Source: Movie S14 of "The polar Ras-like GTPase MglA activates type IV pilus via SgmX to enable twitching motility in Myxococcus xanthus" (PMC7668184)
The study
M. xanthus is a rod-shaped bacterium that moves on surfaces with two engines, type IV pili (twitching, or S-motility) and the Agl-Glt gliding machinery (A-motility), and can reverse its direction. The authors study how the small GTPase MglA and the protein SgmX relate to pilus activity, using genetics and fluorescence microscopy of living cells.

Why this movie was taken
It follows an altered SgmX in one living cell. In strain RM288, the only SgmX present is the mimB variant, cut short at its C-terminal end and fused to the green fluorescent protein sfGFP; the strain is otherwise wild type and still has MglA. The cell is on a 1.5% agar pad, where movement is driven by Agl-Glt and not by pili. Single panel, fluorescence only, shown in grey: brighter means more SgmX-mimB-sfGFP. One image every 30 s, with the clock printed in seconds, from 0 to 1170 s (about 20 min). Scale bar (white, top of the first frame) 2 µm.

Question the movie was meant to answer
Where is the truncated SgmX in the cell, and does its distribution change over time as the cell moves?

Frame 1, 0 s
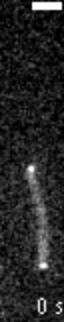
This M. xanthus cell is a polarised rod, about 6 to 7 µm long, whose two poles normally do different jobs. In wild-type cells, active, GTP-bound MglA gathers at the leading pole, where it promotes assembly of the Agl-Glt gliding machinery and, through SgmX, activates type IV pili. When a cell reverses, MglA switches poles, so the former rear becomes the new front. SgmX, a protein rich in TPR repeats, is thought to depend on MglA to reach the leading pole, with its C-terminal region implicated in that interaction. The mimB truncation removes part of this end, so the movie asks whether the shortened protein still follows the cell's polarity although MglA is present. Agl-Glt drives the cell on this firm agar, so movement can reveal which pole leads even if pilus control is altered.

At the start, SgmX-mimB is held at both poles: each carries a compact cluster of similar brightness, and a weaker pool extends through the cytoplasm between them. The truncated protein therefore can still bind something polar, probably a site present at both ends, but shows no clear preference for one. A single frame cannot tell which pole is leading, or whether this symmetry is stable or a passing state during a reversal.

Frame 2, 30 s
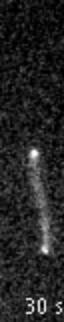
The cell is now gliding along its long axis, which shows which pole leads: the one nearer the scale bar. Both poles advance together by about 1 µm in 30 s, roughly 2 µm/min, so the whole rod is translocating rather than stretching. That speed fits Agl-Glt gliding, in which, from other work, machinery assembled at the front with MglA-GTP pushes against the substrate through focal adhesions. Stage drift is less likely, because the movement follows the cell's axis.

SgmX-mimB stays clustered at both poles while the cell moves, so bipolar binding does not require a stalled cell. The front cluster now looks somewhat larger and brighter than the rear one, but a difference of this size in a single frame could be focus or noise. If it persists, the truncated protein may keep some bias toward the leading pole; a reversal would test whether that bias follows polarity.

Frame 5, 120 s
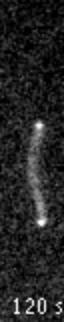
The cell keeps gliding toward the same leading pole without reversing, while SgmX-mimB stays clustered at both ends. Both poles advance about 1.9 µm in 90 s, near 1.3 µm/min, in fairly even steps. The front veers to one side, and the resulting bend stays at nearly the same place on the agar while the rod slides through it, so the flexible body follows the path set by its front. This fits Agl-Glt thrust along the cell, although fluorescence from SgmX cannot show the motors themselves.

The front cluster's apparent advantage at 30 s has faded: by 120 s the rear cluster is about as bright, so that difference is not evidence of a stable leading-pole bias. Persistent bipolarity during one-way movement argues against a passing reversal state. Probably the shortened SgmX binds a site present at both poles, with its MglA-directed targeting weakened; MglA itself is not visible here. The weaker cytoplasmic pool remains along the body.

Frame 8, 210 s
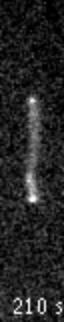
The cell keeps its polarity, still gliding toward the same leading pole without reversing. The front advances about 1.7 µm in 90 s, and its pace eases only from roughly 1.3 to 1.0 µm/min, within the ordinary variation of Agl-Glt gliding. The bend stays near the same place on the agar and now lies close to the rear. Between 180 and 210 s the rear pole swings inward by about 0.3 µm, cutting the corner that the front had made. The tail is probably held less tightly to the agar than the rest of the rod, so the stiffness of the body can straighten it.

SgmX-mimB remains at both poles, with the cytoplasmic pool between them. The clusters are similar at 150 s, but at 180 and 210 s the leading one becomes the weaker, reaching about three quarters of the rear one, while the direction is unchanged. The change is mostly a dimming at the front, which could be focus, noise or brief loss of protein from that pole. It shows no transfer between poles, and a leading cluster that is weaker than the lagging one is opposite to what MglA-directed targeting would give. Continued bipolarity strengthens the view that the shortened SgmX binds both ends without strongly favouring the leading one.

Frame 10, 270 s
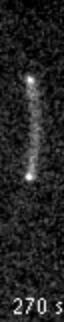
The cell keeps the same polarity and glides on without reversing. Both poles advance about 1.4 µm in 60 s, at about 1.3 and then 1.5 µm/min, so the easing to about 1 µm/min before 210 s did not last. It is better read as ordinary variation in Agl-Glt gliding than as failing thrust. The rear pole has now been drawn to within about 1 µm of the old bend, while the front veers slightly again and leaves a new gentle curve along the body. The rod is still following its leading end.

SgmX-mimB stays clustered at both poles, with its weaker cytoplasmic pool between them. The leading cluster, which had dimmed by 210 s, is back near the level of the rear one at 240 and 270 s, so the imbalance was temporary. No leading-pole preference appears while the cell moves efficiently. Probably the cell's front-rear polarity still works and the truncated protein reads it poorly, although MglA's position is not visible and only a reversal would test this directly.

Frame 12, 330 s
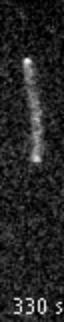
The cell holds its polarity and keeps gliding toward the same leading pole. Both ends advance about 1.2 µm in 60 s, slightly slower than over the last interval but within the variation already seen. The rear pole is drawn along the curve that the front made earlier, so the trailing body is again following the path set by its leading end.

SgmX-mimB remains at both poles, but the balance has shifted slightly. The rear cluster, at most slightly stronger at 270 s, equals the front one at 300 s, then looks a little dimmer and less compact at 330 s, while the front stays tight. Some protein may have left the rear site for the cytoplasm, since binding there could be reversible, but a slight tilt out of focus or noise would look the same. The relative brightness of the poles has now varied both ways with no change in direction, so this is not evidence of a leading-pole preference.

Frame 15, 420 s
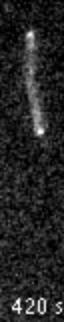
The cell keeps the same leading pole and glides on without reversing. Both ends advance about 1.7 to 1.8 µm in 90 s, with the pace rising gently from about 0.9 to 1.4 µm/min, within the range already seen for Agl-Glt gliding. The front has turned slightly back from its earlier veer, leaving a shallow bend in the body, while the rear is still drawn along behind it.

SgmX-mimB is again compact at the rear pole: the cluster that looked dim at 330 s is tight by 360 s and, at 420 s, at least as bright as the front one. The 330 s dip was therefore brief, more likely a focus change than a lasting loss of protein, although rapid unbinding and rebinding cannot be excluded. A strong cluster at the lagging pole of a steadily moving cell again suggests that the truncated protein binds both poles with little regard to which one leads. Whether MglA itself is correctly placed remains unseen.

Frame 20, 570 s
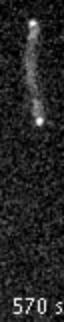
The cell reverses, giving the test that earlier notes were waiting for. It keeps gliding toward its old front but slows from about 1.4 to 0.7 µm/min by 510 s. Both poles then step back slightly by 540 s, and by 570 s the rod retreats at about 1.4 µm/min with its former rear leading. The turn falls around 510 to 540 s. In other work, Frz signalling triggers such switches: MglA and its GAP, MglB, exchange poles and the Agl-Glt machinery assembles at the new front. Probably that happened here, so polarity control still works in this strain, although those proteins are not visible.

SgmX-mimB does not empty from either pole. Both clusters stay compact throughout, supporting binding that largely ignores polarity. The new leading cluster looks brighter at 540 and 570 s, which could be a residual MglA-dependent bias. However, it was already strong before the turn, and the balance has varied without reversals, so later frames must show whether the difference lasts.

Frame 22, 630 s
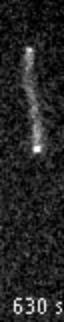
The reversal holds: the cell now glides steadily with its former rear in front, so the switch at 510 to 540 s was a true change of polarity and not a brief backward slip. Both poles travel about 1.8 µm in 60 s in two nearly equal steps, slightly faster than just after the turn and among its quickest gliding so far. Probably the Agl-Glt machinery is now fully engaged from the new leading end.

SgmX-mimB stays tightly clustered at this new front. The lagging cluster weakens between 570 and 600 s and stays weak at 630 s, at about 70% of the leading one, but does not vanish. The front's advantage has thus lasted since 540 s and grown, which would fit a residual MglA-dependent bias, or loss from the old front. Bleaching alone should dim both ends, but a tilt in focus could dim one. The same pole was brighter by nearly as much at 210 s, when it was the lagging one, so this size of imbalance does not by itself reveal which end leads, and a pole-specific difference is possible too.

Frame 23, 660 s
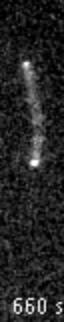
The cell keeps its new polarity and glides on with its former rear leading. Both poles advance about 0.9 to 1 µm in 30 s, near 1.9 µm/min, matching the previous pace, so Agl-Glt thrust is probably sustained from this end. The lagging pole is drawn toward the body's earlier bend and the rod straightens, again with the trailing body following the path of its front.

SgmX-mimB is compact again at the lagging pole, and that cluster is brighter than at 630 s, though still weaker than the leading one. This recovery weakens the earlier suggestion of slow loss from the old front: the dimming was more likely a focus change, or brief exchange with the cytoplasmic pool. The leading pole's advantage since 540 s persists but is no longer growing. It could be a residual MglA-dependent bias or a lasting difference between these two poles; only another reversal could separate them.

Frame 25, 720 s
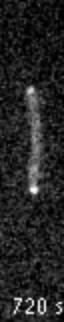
The cell keeps its new polarity and glides on with its former rear leading, so Agl-Glt thrust probably continues from that end. Both poles advance about 1.7 to 1.8 µm in 60 s, slower in the first step (about 1.5 µm/min) and faster in the second (about 2 µm/min), within the range already seen. The rod stays nearly straight, with only a shallow bend.

SgmX-mimB remains at both poles, and the leading cluster is bright and compact throughout. The lagging cluster is tight and almost as bright at 690 s, then dimmer and more diffuse at 720 s, without any change in direction. The leading pole's advantage since the reversal is therefore fluctuating rather than fixed, mostly because the lagging signal varies. Reversible binding of the truncated protein could do this, as could that end tilting out of focus. About three minutes after the turn, neither pole has emptied, which supports binding that follows polarity weakly at most.

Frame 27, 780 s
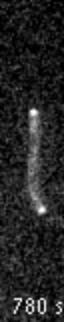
The cell keeps its former rear in front but steers off its straight course. The leading end turns to one side, mostly after 750 s, and bends the rod just behind it while the rest of the body stays nearly straight. Both poles advance about 1.4 to 1.5 µm in 60 s, slightly slower than over the last interval, so Agl-Glt thrust probably continues. The turn needs no pili: a flexible rod pushed from along its body can be deflected at its tip, perhaps by uneven agar or slime, neither visible here.

SgmX-mimB is compact again at the lagging pole by 750 s, and by 780 s that cluster is about as bright as the leading one. The front's advantage after the reversal has therefore faded without any change in direction, which weakens the idea of a residual MglA-dependent bias or a fixed difference between the poles. About four minutes after the turn, the truncated protein is nearly symmetric, as expected if its polar binding largely ignores which end leads.

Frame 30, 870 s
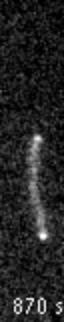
The cell keeps its former rear in front and glides on without reversing, so Agl-Glt thrust probably continues. Both poles advance about 1.7 to 1.8 µm in 90 s, at about 1 µm/min in the first two steps and near 1.5 µm/min in the last, so the slowing was temporary. The leading end comes back toward the cell's original heading, relaxing the sharp bend behind it. The bend keeps its place on the agar while the rod slides through it, and the lagging end is drawn along the same track. The whole image shifts sideways by up to 0.2 µm between frames; once that is allowed for, the body shows no sideslip, as expected for thrust directed along the rod.

SgmX-mimB remains clustered at both poles. The balance is close at 810 and 840 s, then the lagging cluster becomes somewhat dimmer by 870 s while the leading one stays bright and compact. The near-symmetry at 780 s thus lasted about a minute, but this front advantage is within the earlier fluctuations and could reflect focus. More than five minutes after the turn, the old front still holds the protein.

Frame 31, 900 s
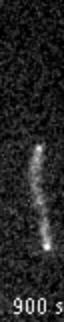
The cell keeps its former rear in front and glides on without reversing, so Agl-Glt thrust probably continues at the recovered pace: both poles advance about 0.7 to 0.8 µm in 30 s, near 1.5 µm/min. The gentle curve in the trailing half persists because the lagging end is passing along the body's earlier track, which curves there.

SgmX-mimB remains at both poles, but the lagging cluster is slightly dimmer again and stands out less from the cytoplasmic pool, while the leading one stays compact and brighter, the lagging one having about 80% of its signal. Some protein may have left the old front for the cytoplasm. However, the trailing half of the body also looks broader and blurrier, so a tilt out of focus explains the dimming at least as well. Similar dips at 630 and 720 s recovered, so this is not yet evidence of a lasting leading-pole preference. More than six minutes after the turn, the old front has still not emptied.

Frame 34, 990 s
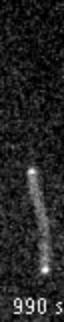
The cell keeps its former rear in front but is losing pace. Both poles advance about 1.5 µm in 90 s, and each step is shorter than the last: roughly 1.6, then 0.8, then 0.6 µm/min. Because both ends slow together, the whole rod is decelerating, so net Agl-Glt thrust has probably fallen or drag has risen. A similar slowdown preceded the turn at 510 to 540 s, but slowing at 210 s recovered, so it does not by itself predict a reversal. The trailing half straightens as the rear is drawn along, while the leading part bends gently to a new heading.

SgmX-mimB recovers at the lagging pole while direction is unchanged: by 930 and 960 s that cluster nearly matches the leading one, and at 990 s it is only slightly weaker. The dimming at 900 s was therefore temporary, from focus or reversible binding. Nearly eight minutes after the turn, the truncated protein still occupies both poles.

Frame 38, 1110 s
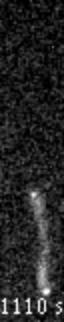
The cell keeps its former rear in front, and gliding recovers before slowing sharply. Both poles advance about 1.4 to 1.5 µm in 120 s: the pace rises from roughly 0.7 to 1.1 µm/min by 1080 s, then falls to about 0.3 µm/min in the last step. The slowdown at 990 s therefore did not lead straight into a reversal. Because both ends slow together, net Agl-Glt thrust on the whole rod may have fallen again, or drag has risen. This could be a pause or the approach to a turn, but it is a single 30 s step, small shifts of the image between frames may exaggerate it, and neither pole has stepped back. The leading tip bends slightly to one side after 1050 s, so the cell may be meeting local resistance.

SgmX-mimB stays compact and bright at the leading pole. The lagging cluster dims at 1020 s to about 70% of the leading one, nearly equals it by 1080 s and is down to about 70% again at 1110 s, repeating earlier fluctuations. Nearly ten minutes after the turn, the old front still holds the truncated protein, so its binding there does not require that pole to lead.

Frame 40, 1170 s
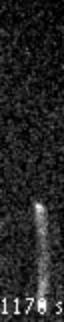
The cell resumes gliding with its former rear in front, so the near-stop at 1110 s was at most a brief pause and not the start of a second reversal. The lagging pole advances about 0.8 µm in 60 s, faster in the first 30 s (near 1.1 µm/min) than in the second, and the leading end moves with it. Agl-Glt thrust is probably still directed from the same end. The rod straightens as its trailing end is drawn into line.

SgmX-mimB at the lagging pole becomes dimmer and more diffuse at 1140 s, then is bright again at 1170 s, another brief fluctuation from focus or reversible binding. The leading cluster persists, but the printed clock overlaps it, so the poles' brightness cannot be compared here.

Over 20 min, including one reversal, the truncated protein stayed bipolar with fluctuating balance. The cell thus kept directional movement and could switch it, while SgmX-mimB followed that polarity weakly at most. This fits impaired MglA-directed targeting, but loss of MglA guidance may not be the whole cause: in cells without MglA, full-length SgmX loses much of its polar signal and does not become more symmetric (PMC7519303). The truncation may therefore also let the protein bind poles more readily by another route. MglA was not seen and pilus activity was not tested.

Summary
This *M. xanthus* cell glides as a flexible, polarised rod. From other work, active MglA at the leading pole promotes Agl-Glt assembly and, through SgmX, type IV pili; a reversal exchanges the poles' roles. Here only SgmX-mimB is visible, so MglA, the motors and the pili are inferred.

From 0 s the cell glided with one pole leading, covering about 6 µm by 270 s (mean about 1.3 µm/min). It slowed towards 510 s, turned between 510 and 540 s, and by 570 s its former rear led. It kept that direction to 1170 s, fastest (near 2 µm/min) in the minutes after the turn, with slowing around 990 s and a near-stop in one step at 1110 s that did not become a reversal. The trailing body mostly followed the curves made by the front.

SgmX-mimB stayed clustered at both poles, over a weaker cytoplasmic pool, before and after the turn. The balance between clusters fluctuated, but neither pole emptied. Directional movement and its reversal therefore did not require the protein to relocate from pole to pole.

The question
SgmX-mimB is mainly at both poles, with some in the cytoplasm. Its distribution fluctuates as the cell moves, but does not switch between poles. Both clusters are clear at 0 and 270 s, with the original front leading, and at 870 s, with the other pole leading. At 630 s the lagging cluster is weak, but it recovers. At 1170 s the lagging cluster is visible, while the clock obscures the leading one. The contrast with the full-length protein is strong: in the study's movie of a reversing SgmX-sfGFP cell, a single cluster sits at the leading pole, and within about 10 s it is gone from the old front and present at the new one.

The movie answers clearly for bipolar location in this cell, and partly for dynamics: there is one cell and one reversal, focus varies, and the clusters are often saturated and the display may be rescaled frame by frame, so only the balance between poles can be trusted. On average the cluster at the original rear was about 5% the brighter before the turn, while lagging, and nearly 20% after it, while leading. A weak bias toward the leading pole is therefore possible. The movie cannot show why targeting changed. In other work the last TPRs of SgmX bind MglA and the middle ones bind FrzS, which also sits at both poles (PMC11580455); if the truncation spares the middle repeats, FrzS could hold the protein at both ends.

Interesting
First, the pole that led after the turn was often the brighter one, even while still lagging (at 210 and 480 s), and more so once it led (clearly at 600 to 630 s). It may bind more SgmX-mimB because of pole age or composition, with a weak effect of leading added. Confidence is low, because the poles were sometimes equal, focus varied and there was only one reversal. Following many cells from division through several reversals, with z-stacks, would separate pole identity from direction.

Second, the lagging cluster dimmed and recovered repeatedly, as at 630 to 660 s and 1140 to 1170 s. The truncated protein may exchange between pole and cytoplasm. Confidence is low, since tilt could do the same and the smaller changes are close to the noise. Bleaching one pole and measuring recovery, with a uniform cytoplasmic marker to control for focus, would test this.

Third, slowing preceded the reversal, but the slowing around 990 s and the near-stop at 1110 s were followed by renewed movement in the same direction. Loss of thrust and polarity switching may be separable. The slowing at 990 s is fairly certain, because it spans several frames; the near-stop is a single step that image shifts may exaggerate, and the cause of either is unknown. Imaging MglA and an Agl-Glt component during many pauses, including in *frz* mutants, would test it.

